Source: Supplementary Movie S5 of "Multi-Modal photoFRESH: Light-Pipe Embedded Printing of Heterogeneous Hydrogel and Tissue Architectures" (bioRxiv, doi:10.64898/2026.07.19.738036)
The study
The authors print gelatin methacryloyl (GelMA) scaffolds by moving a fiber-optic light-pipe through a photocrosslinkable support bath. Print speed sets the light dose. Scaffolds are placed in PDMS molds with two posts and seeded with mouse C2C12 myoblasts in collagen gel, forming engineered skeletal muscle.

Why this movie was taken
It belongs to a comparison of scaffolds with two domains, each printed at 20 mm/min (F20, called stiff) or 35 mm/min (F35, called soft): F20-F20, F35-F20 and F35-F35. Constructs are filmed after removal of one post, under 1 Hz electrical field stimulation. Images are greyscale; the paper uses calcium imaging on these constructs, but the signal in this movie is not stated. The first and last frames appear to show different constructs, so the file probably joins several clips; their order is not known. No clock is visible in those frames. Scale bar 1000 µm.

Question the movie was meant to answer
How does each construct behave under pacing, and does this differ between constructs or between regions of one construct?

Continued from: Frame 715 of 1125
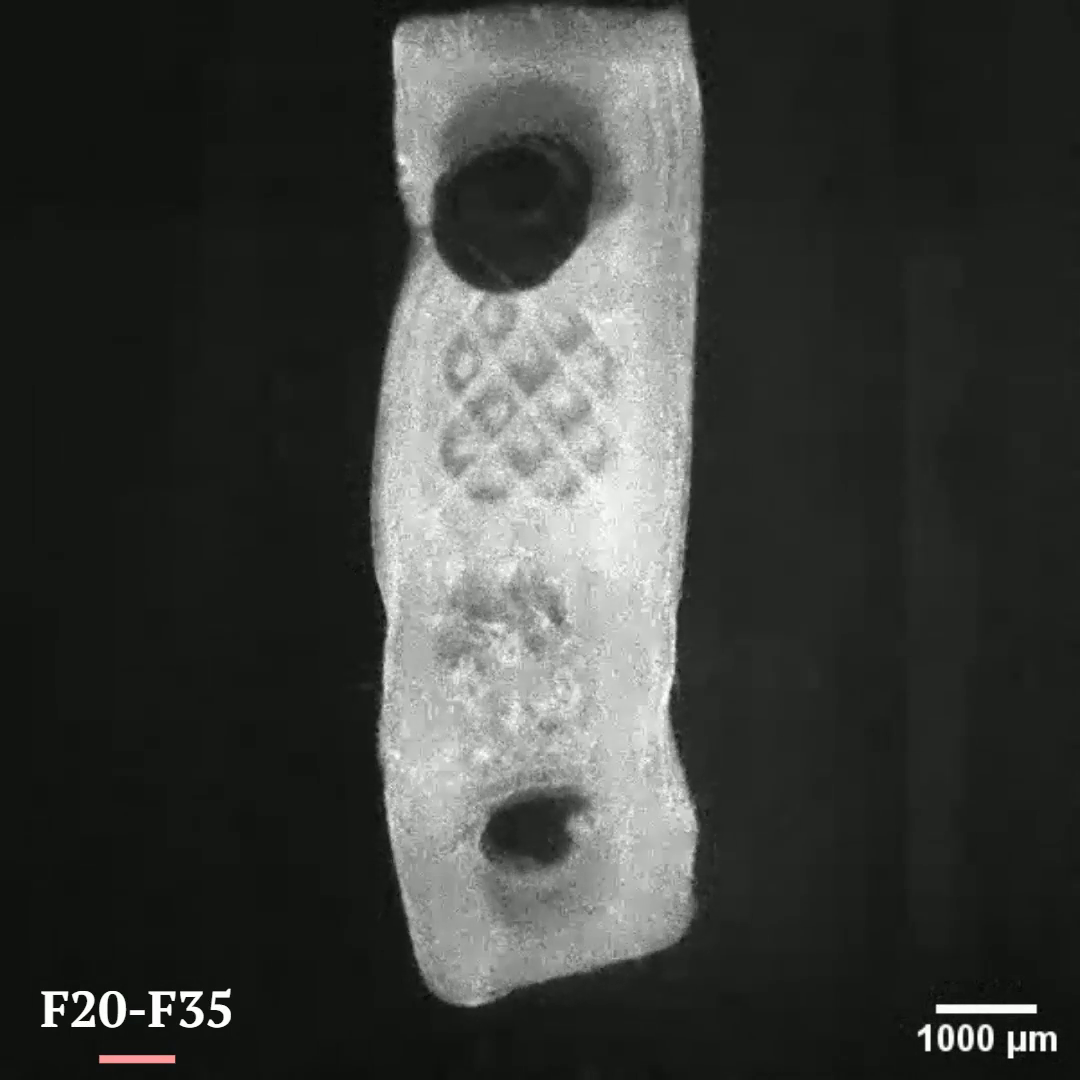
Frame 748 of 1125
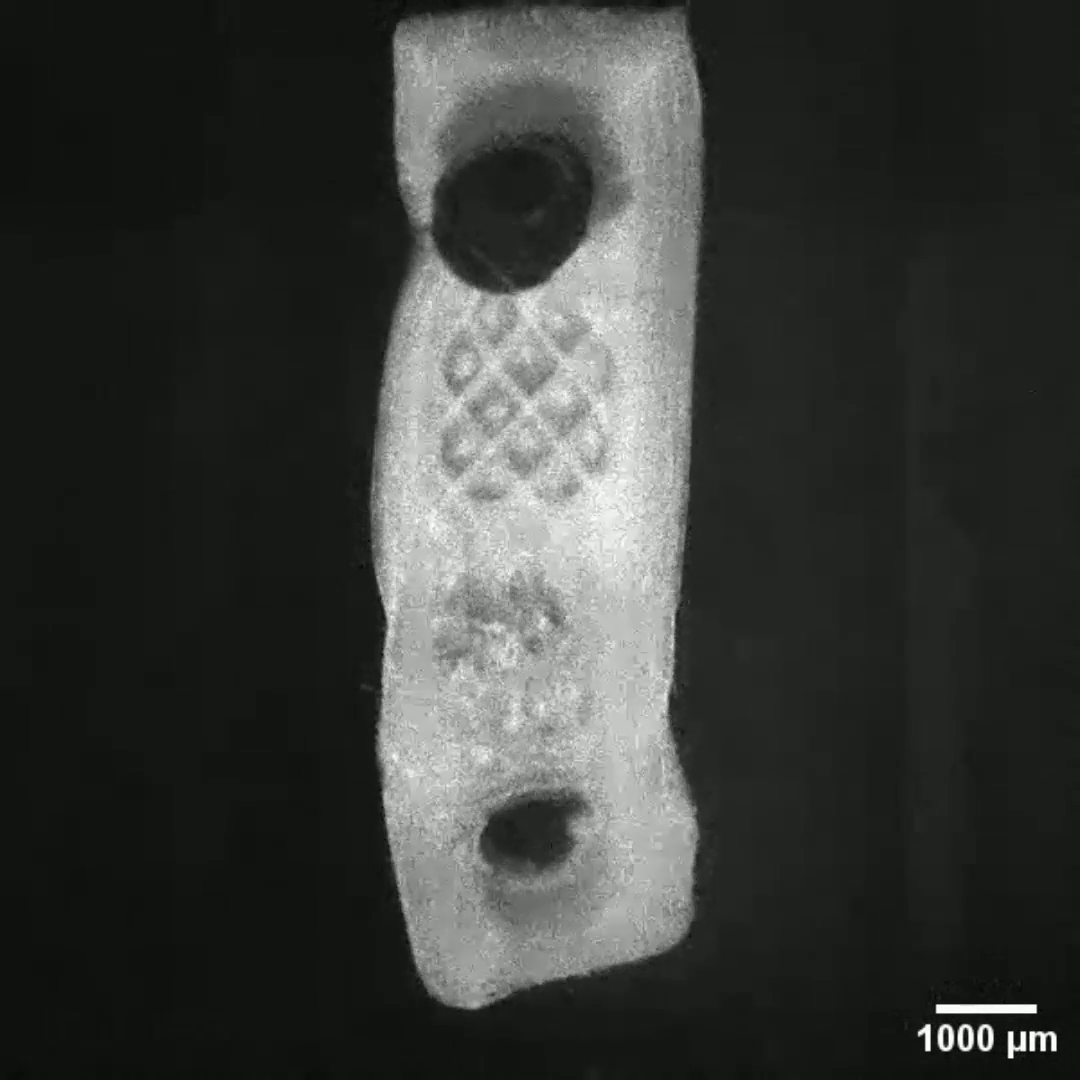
The F20-F35 muscle relaxes from the 715 twitch and then begins the last beat of its clip. The signal and streaks beside the post have largely gone by 721, about 0.2 s at roughly 30 frames per second, and the free end eases back, fitting SERCA uptake after a brief release. The muscle rests through 743.

The beat due here arrives: the signal jumps at 745, lengthwise streaks run along both margins, and at 747 the vacated hole is about 59 µm closer to the post. Frame 748 is therefore a response caught near peak shortening, as its signal starts to fall, not compression or a weak beat.

The label has faded, so this clip is ending. It has shown twelve regular responses, one for each second-long interval at that rate. At rest the hole has crept about 15 µm toward the post. In the average beat the patchy lattice shortens about 1.1% and the crisp lattice about 0.35%. The patchy, presumably soft, domain thus yields about three times more, although margins beside the crisp lattice brighten as strongly.

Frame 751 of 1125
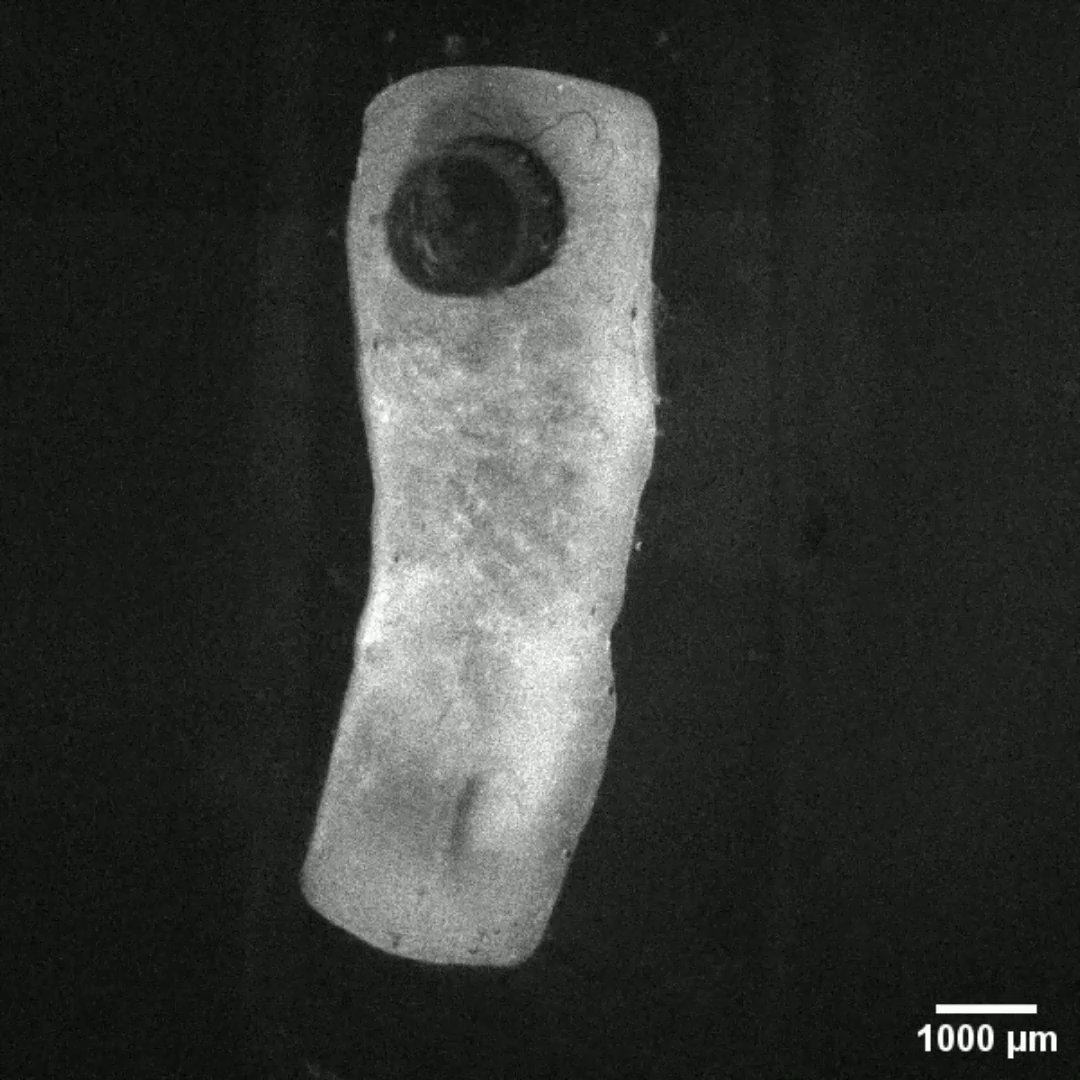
A third tissue now replaces the mixed construct, so this sudden change in shape is not a contraction. No label is visible, but by elimination it is probably F35-F35, with both domains soft.

The muscle appears to have compacted and deformed its scaffold most before filming. It is roughly 9 mm long against about 10 mm for the others, bends sideways toward the free end and has uneven waists. Its lattices are reduced to mottling, and the vacated hole has closed to a slit. That hole was square in F20-F20 and oval in F20-F35, a trend that fits lightly crosslinked GelMA yielding to cell traction and collagen compaction. With one construct of each type, handling or poor printing could also explain it.

A compliant scaffold should let the myotubes shorten more per pulse, but this single view cannot show twitching. The brighter free-end flank may be denser or thicker tissue rather than calcium release; only rhythmic brightening would distinguish them.

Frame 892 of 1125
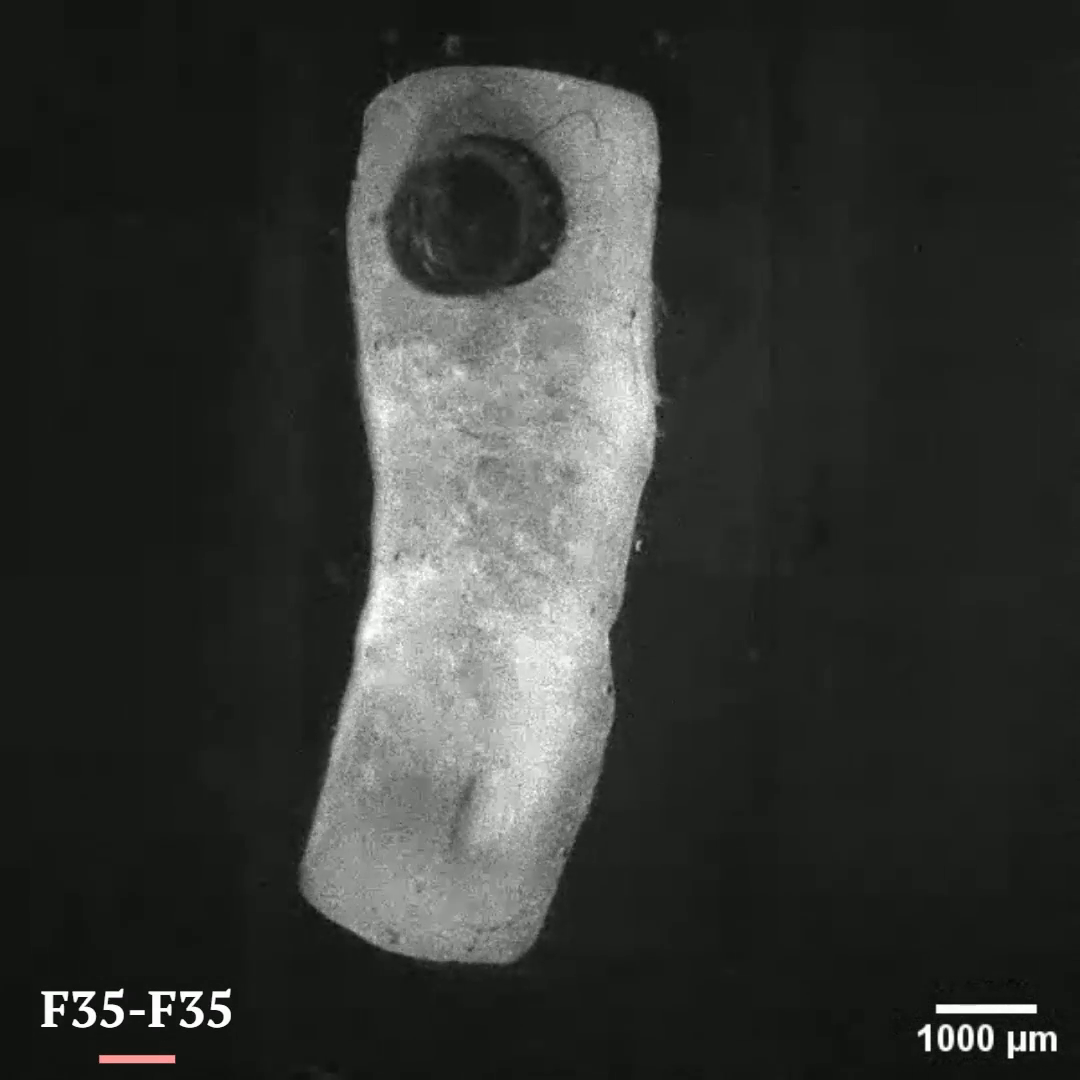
The soft construct twitches with every pulse here, and the label confirms F35-F35. Beats come at about 761, 791, 821, 851 and 881, exactly 30 frames apart. At each, the signal rises about 6% and the margins brighten most, in continuous lengthwise lines beside the post, while the bath changes little. The slit is pulled roughly 85–95 µm toward the post and slightly sideways, toward the side the strip already bends to. That is well above the F20-F35 and F20-F20 pulls. Frame 892 catches the muscle back near rest.

Shortening is concentrated near the anchored end. Tissue next to the post shortens by about 2–3% during each beat, but the half near the free end by only about 0.3%; the free end mostly rides along. The signal rise fades the same way, from several per cent near the post to little around the slit, so local calcium and local shortening correspond.

The resting position also creeps toward the post by about 25–30 µm since 751, beyond the twitches themselves, so a slight lasting shortening builds up.

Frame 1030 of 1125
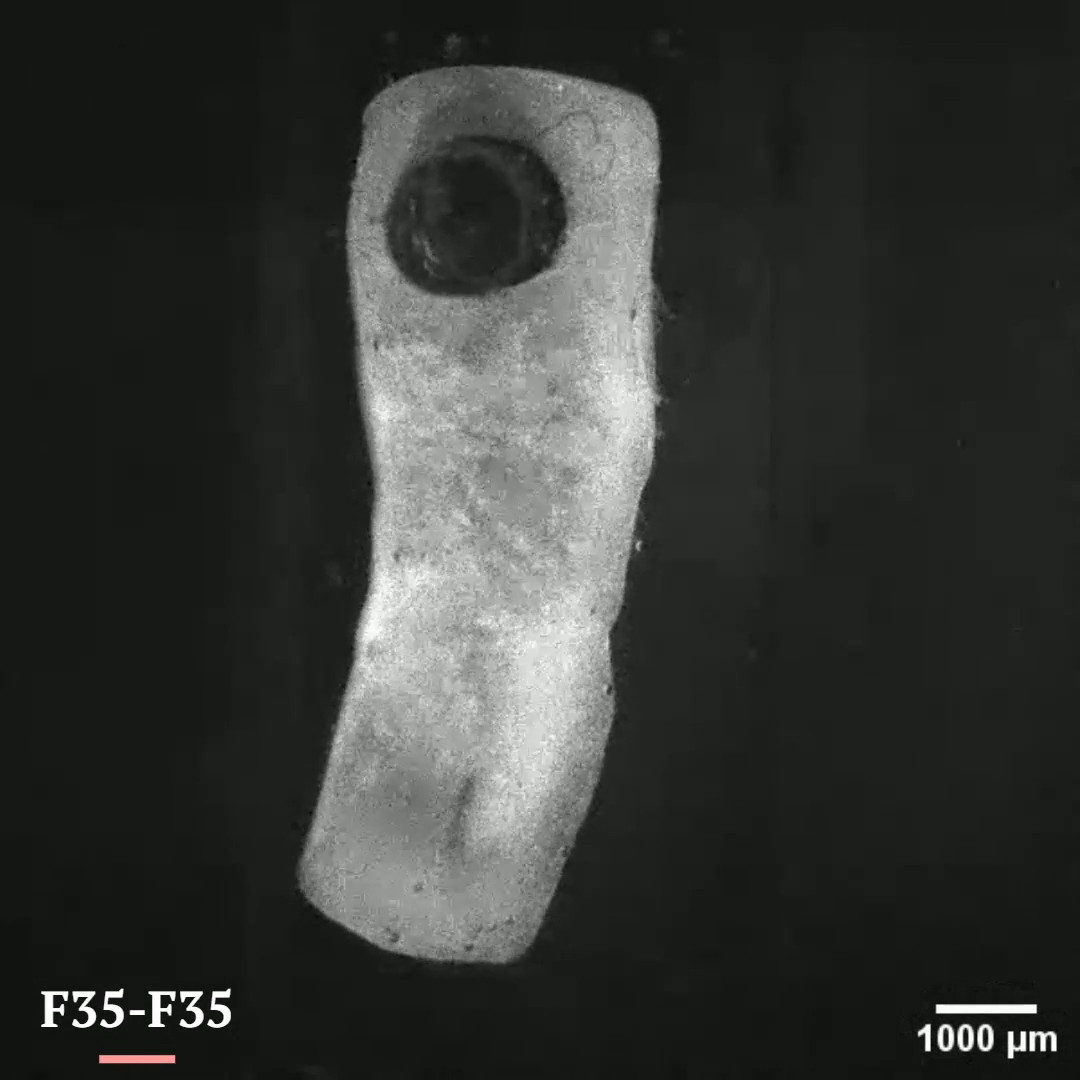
The soft construct keeps twitching one-to-one, at about 911, 941, 971 and 1001, with the next response starting by 1031 just after this frame. Each signal rise is about 6%, and each pulls the slit some 78–87 µm toward the post before it recoils. The weak brightening at 915 is the tail of the 911 beat, and 1007 lies late in relaxation from 1001, so neither marks a dropped beat. Frame 1030 lies at the edge of the next response, which explains its faint lengthwise texture without tip movement.

The pull is steady over these beats, so neither excitation nor force is failing. The tissue near the post again shortens most, about 2–3%, while the free-end half shortens by only about 0.3%. Two nominally soft domains therefore do not behave alike, perhaps because responding myotubes are sparser or weaker toward the free end, where the signal also changes little.

Between beats the slit rests roughly 15–20 µm closer to the post than at the start of this interval, so slow shortening continues beneath the twitches.

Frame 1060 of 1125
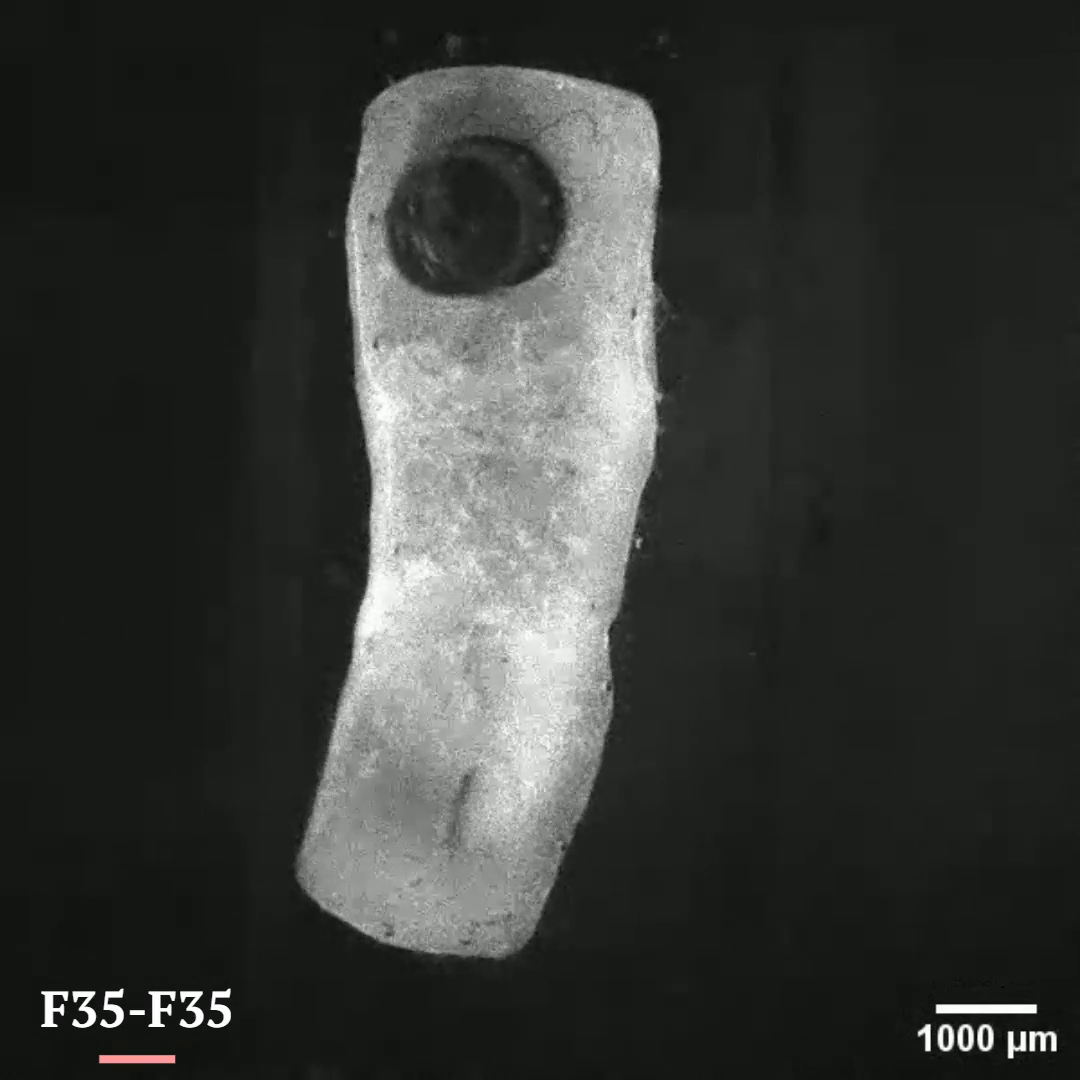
The soft construct twitches twice here. The response at 1031 follows immediately after the last frame, and the next is under way at 1060. The first lifts the signal about 6% and pulls the slit about 83 µm toward the post by 1033. At 1060–1061 the signal jumps again and sharp lengthwise lines appear along the margins beside the post, as expected if aligned marginal myotubes release calcium together; the slit is already some 45 µm closer and reaches about 85 µm at 1063.

The two beats are 30 frames apart, so capture is one-to-one with no weak or dropped beat. The free end also swings slightly toward the side it already bends to, which suggests that one flank pulls more. Signal rises more along the margin on the bend's inner side than on the opposite one, matching that asymmetry.

Tissue beside the post shortens about 2%, the free half far less. The pull is larger than the roughly 58 µm in F20-F35, so the fully soft construct moves further.

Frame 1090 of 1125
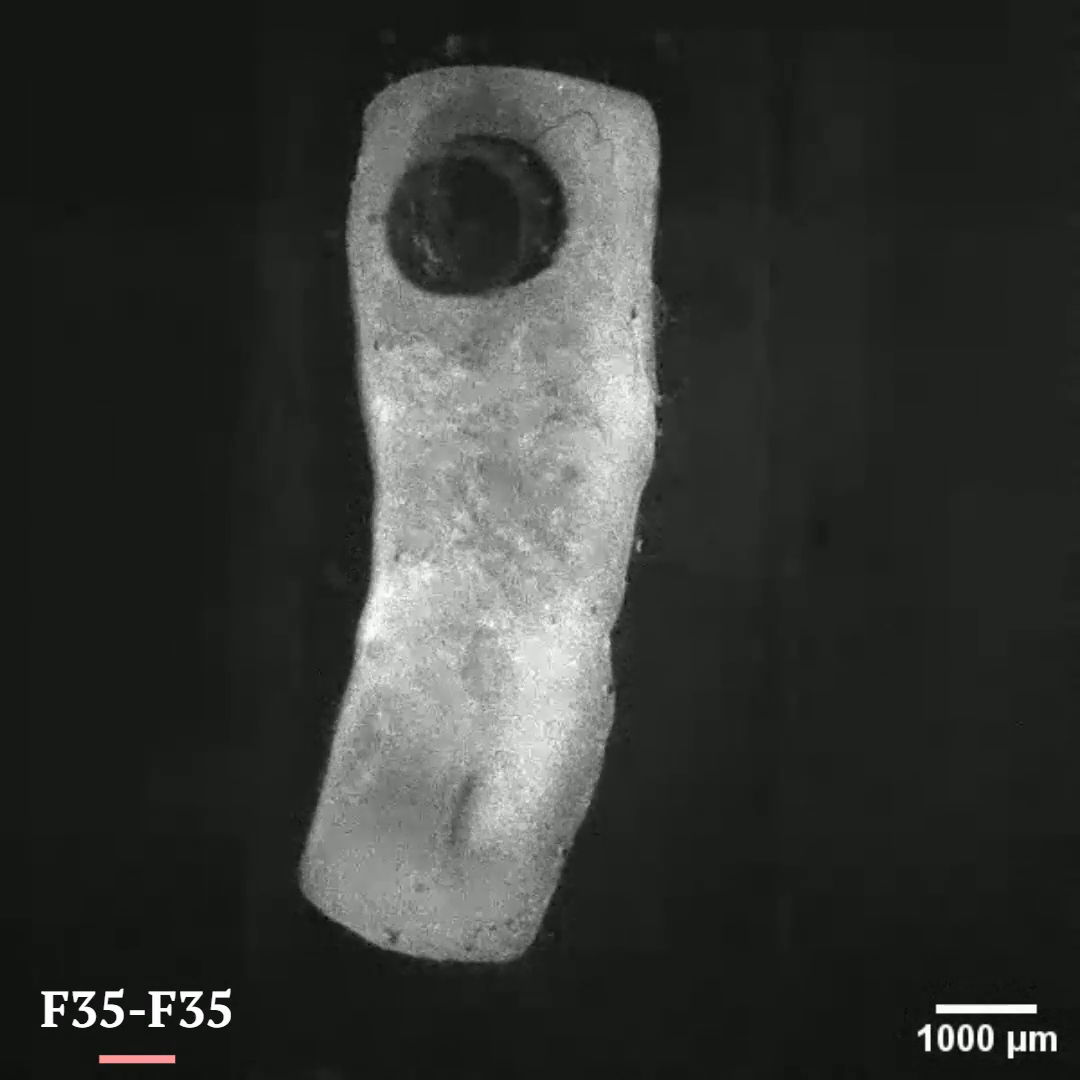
The soft construct relaxes after the 1060 twitch, as its myotubes clear calcium back into the sarcoplasmic reticulum. The slit reaches its greatest pull, about 85 µm, at 1063, when the signal has already begun to fall, and is mostly back by 1067–1069. The sharp marginal lines fade over the same frames. Shortening thus trails the signal by about two frames and then reverses, showing elastic recoil of the matrix.

The muscle rests from about 1070 until 1089, where the signal is at baseline. The following response is just beginning at 1090: by 1091 the signal has jumped about 6%. So the slightly crisp margins at 1090 belong to the onset of a normal beat, 30 frames after the last, and not to a dropped one.

Recoil is not quite complete. Each resting position lies a few micrometres closer to the post than the one before, so a small creep accumulates on top of the reversible twitch. Shortening in this beat is again concentrated near the post, at about 2%.

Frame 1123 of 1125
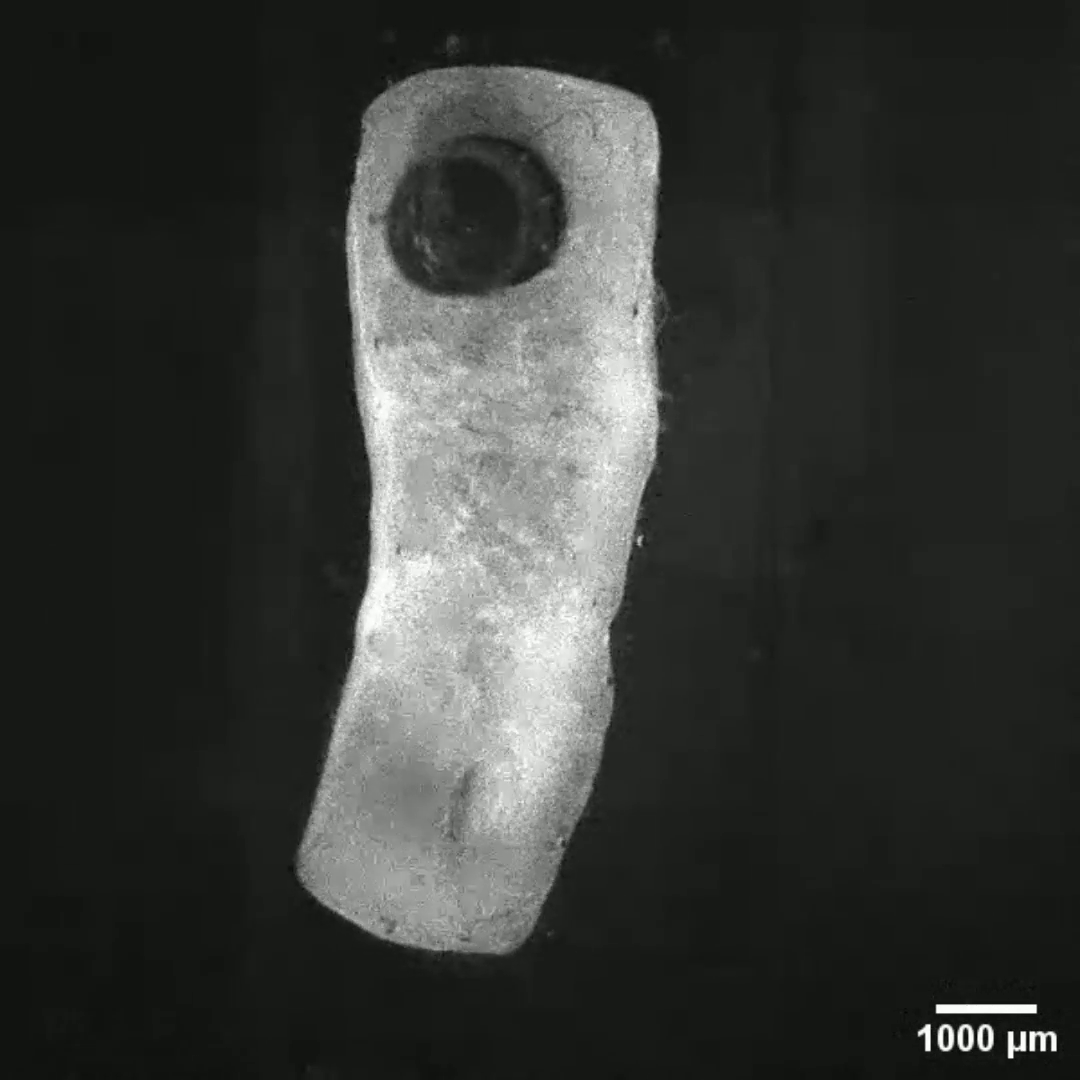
The soft muscle twitches at both pulses here, at 1091–1093 and 1121–1123. Its signal rises about 5–6%, and sharp lengthwise lines appear along the margins beside the post, fitting calcium release in aligned marginal myotubes. The slit is pulled about 80 µm toward the post each time, similar to earlier beats rather than larger. The brightness at 1095 is the tail of the 1091 release. Frame 1123 catches the peak of the last pull, two frames after the signal rose, and relaxation is starting by 1125.

The displacement builds mostly over the half next to the post, which shortens by about 2%. The free half adds little and mostly swings with the bend, so shortening is not shared equally along this soft strip.

Across the clips, the mean pull at the vacated hole is about 30 µm in F20-F20, 58 µm in F20-F35 and 84 µm in F35-F35, all with one response per pulse. The order fits softer scaffolds resisting cell force less, but there is only one construct of each type.

